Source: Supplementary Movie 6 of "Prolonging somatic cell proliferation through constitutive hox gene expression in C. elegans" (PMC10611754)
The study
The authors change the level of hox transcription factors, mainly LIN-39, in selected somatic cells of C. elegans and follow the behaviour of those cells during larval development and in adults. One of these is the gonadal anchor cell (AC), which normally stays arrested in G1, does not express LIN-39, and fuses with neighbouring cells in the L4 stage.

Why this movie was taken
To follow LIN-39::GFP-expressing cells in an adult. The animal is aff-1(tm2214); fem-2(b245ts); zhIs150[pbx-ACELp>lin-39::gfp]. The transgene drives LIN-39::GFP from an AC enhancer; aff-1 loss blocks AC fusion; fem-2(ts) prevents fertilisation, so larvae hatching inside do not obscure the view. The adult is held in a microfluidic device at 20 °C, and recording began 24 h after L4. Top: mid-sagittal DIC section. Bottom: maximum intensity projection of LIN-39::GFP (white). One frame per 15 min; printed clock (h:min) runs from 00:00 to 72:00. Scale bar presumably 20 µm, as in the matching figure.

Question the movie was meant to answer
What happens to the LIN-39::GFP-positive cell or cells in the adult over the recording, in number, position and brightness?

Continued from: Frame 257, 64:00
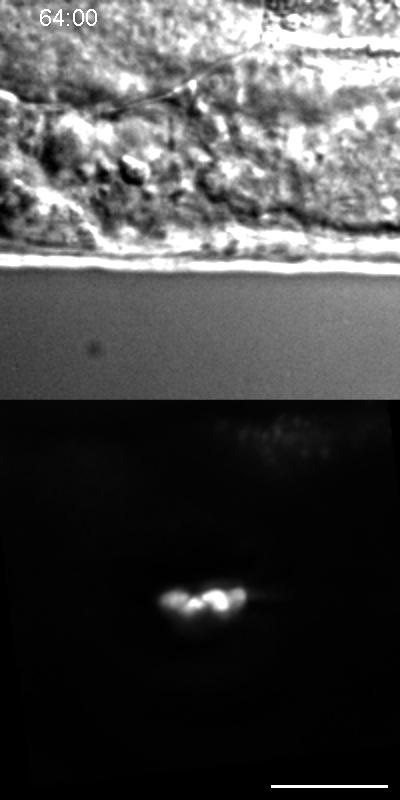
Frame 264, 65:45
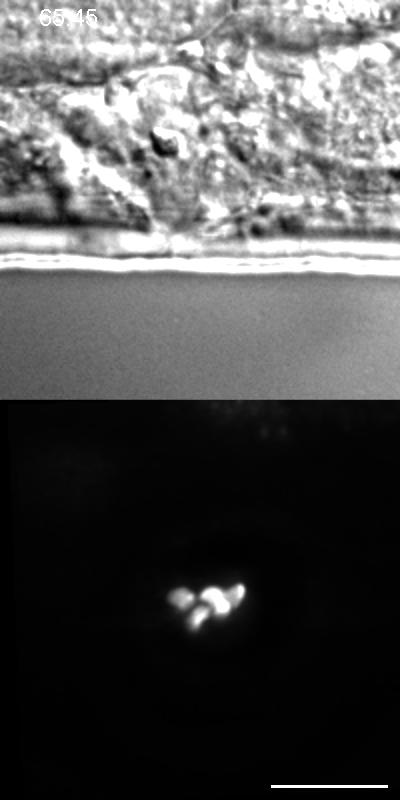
The LIN-39::GFP-positive cells remain a cohesive group of probably five nuclei, with no mitosis, death or departure that I can identify. The row of 64:00 persists at 64:15 and reopens by 64:30. From then on the end nucleus is distinct, its neighbour angles ventrally, and the other three keep their arched order. The gap narrows at 65:30 but is clear again by 65:45, so this is another reversible turn of the cluster. The faint streak beyond the last nucleus is gone by 64:30, as expected for movement rather than a process.

The surrounding tissue slides back and forth. The dark granule jumps about 18 µm along the body between 65:00 and 65:15, then returns about 10 µm by 65:45. The oblique tissue edge next to it shifts the same way, so both probably belong to one mobile mass, moved by bending or rolling. Part of this apparent slip could be movement between the DIC and GFP exposures, so it says little about anchorage. The steady signal and neighbour order still fit paused or very slow cycling.

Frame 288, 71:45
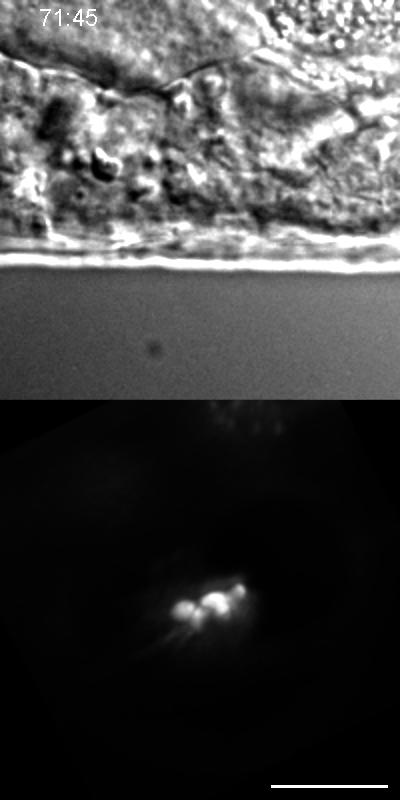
The LIN-39::GFP-positive cells remain a cohesive group of probably five nuclei over these 6 h, with no mitosis, death or departure that I can identify. Their arrangement follows the animal's posture: the group flattens at 67:45 and 69:45, when the oblique tissue edge at the vulva is out of the DIC plane, and the ventral nucleus angles away at 68:45 and 70:45, when that edge returns. This pairing is the best support yet for the cluster turning with the body.

By 71:45 the row is hazy, with the ventral nucleus reduced to a small spot. The dark granule has shifted about 7 µm along the body in the last hour, so bending or rolling again probably hides that nucleus. Faint streaks toward the body wall are more likely scatter or movement than cell processes, like the transient streak at 64:00.

With the recording almost over, these cells have kept LIN-39 without visible proliferation or dispersal for about 40 h, probably paused or cycling very slowly.

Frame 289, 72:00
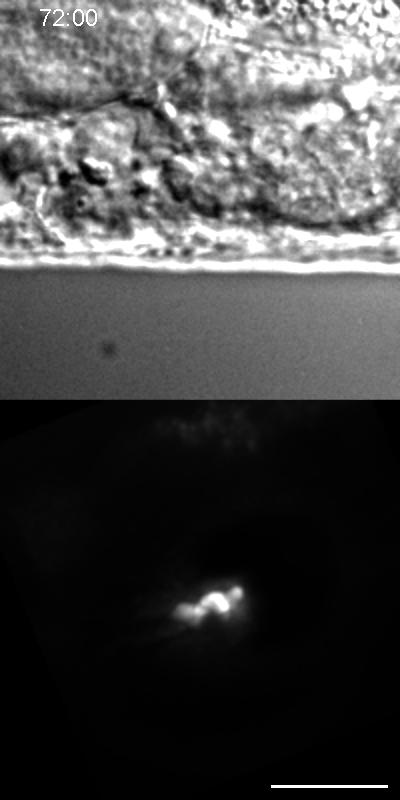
The LIN-39::GFP-positive cells end the recording as one cohesive group of probably five nuclei, with no mitosis, death or departure I can identify. The arched middle pair and the last nucleus stay bright, while the end nucleus dims and blurs into its ventral neighbour. Similar haze reversed at 59:30 and 63:15, so depth or movement is likelier than LIN-39 loss, though no later frame can confirm it.

A speck outside the animal, probably fixed to the device or optics, shifts about 8 µm in this aligned view, while the dark granule shifts only about 2 µm relative to the cluster. Probably the animal slid along the channel and carried cells and nearby tissue together.

Over 72 h, signal rose about fivefold by 16:30 and more slowly after that, with a peak after the mitosis and a dip by 33:00. The cells stayed at the vulva. LIN-39 left all the nuclei together at 26:15–26:45 and compact nuclei were back by 27:00, so the cells went through one synchronous mitosis in the adult. The clearly resolved count rose only to about five, and no second mitosis followed. Sustained LIN-39 can thus accompany adult division but did not keep it going. Earlier AC divisions probably produced the first nuclei, but are inferred.

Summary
The AC normally arrests in G1 without LIN-39 and fuses in L4. Here an AC enhancer supplies LIN-39::GFP, and loss of AFF-1 should prevent fusion. At 00:00 the positive cells formed one dim, lobed cluster at the vulva, so the AC had probably divided already. At least three bodies were likely by 16:30, as LIN-39::GFP rose about fivefold.

At 26:15–26:45 LIN-39::GFP left all the nuclei together and filled one sharply bounded outline; by 27:00 compact nuclei had re-formed. This is best read as one synchronous mitosis in the adult. About six or seven bodies, some small, followed, and about five main nuclei persisted from 30:15.

From 27 to 37 h the group lengthened from about 9 to 13 µm and turned to lie almost along the ventral body wall. Afterwards the nuclei kept their order while bending or rolling repeatedly flattened and reopened the group. No second mitosis, death or departure was seen.

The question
The movie answers much of this. Number: four or five bodies before the mitosis at 26:15–26:45, a brief rise to about six or seven, then about five main nuclei. A clean doubling was not resolved, because nuclei may overlap, stay fragmented or segregate unequally. The AC lineage was not traced, and divisions before the recording are inferred.

Position: the cells stay one group at the vulva, but the group spreads along the body between 27 and 37 h. Because the frames are aligned, small migrations of the whole group cannot be excluded.

Brightness: the signal is dim until about 05:00, has risen about fivefold by 16:30, rises slowly to 26:00, peaks at about 28–29 h, falls by about a fifth by 33:00, then climbs again to about 63 h. The brightest nuclei reach the display limit, so the true rise may be larger.

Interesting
1. All the nuclei released LIN-39::GFP at once, inside one outline. They probably share cytoplasm, either because the AC divided its nuclei without completing cytokinesis or because its daughters fused by a route that does not need AFF-1. Closely packed, synchronised cells are the alternative. Confidence is high for the mitosis, moderate for shared cytoplasm. A membrane marker, or photobleaching one nucleus and the cytoplasm, would separate these.

2. The mitosis did not clearly double the nuclei, and small faint bodies appeared beside larger ones. Chromosomes may have segregated unequally, leaving micronuclei and nuclei with too much DNA. Confidence is low to moderate. A histone marker through the mitosis and DNA measurement afterwards would test it.

3. No second mitosis followed in 45 h although LIN-39 stayed high. Sustained LIN-39 may permit adult cycling without being sufficient for it, perhaps because other inputs are limiting; in normal larvae EGL-43 helps impose the AC's G1 arrest (PMC7117773). Confidence is high for the absence of a second dispersal, low for the reason. A CDK-activity sensor and depletion of LIN-39 before and after 26 h would test this.

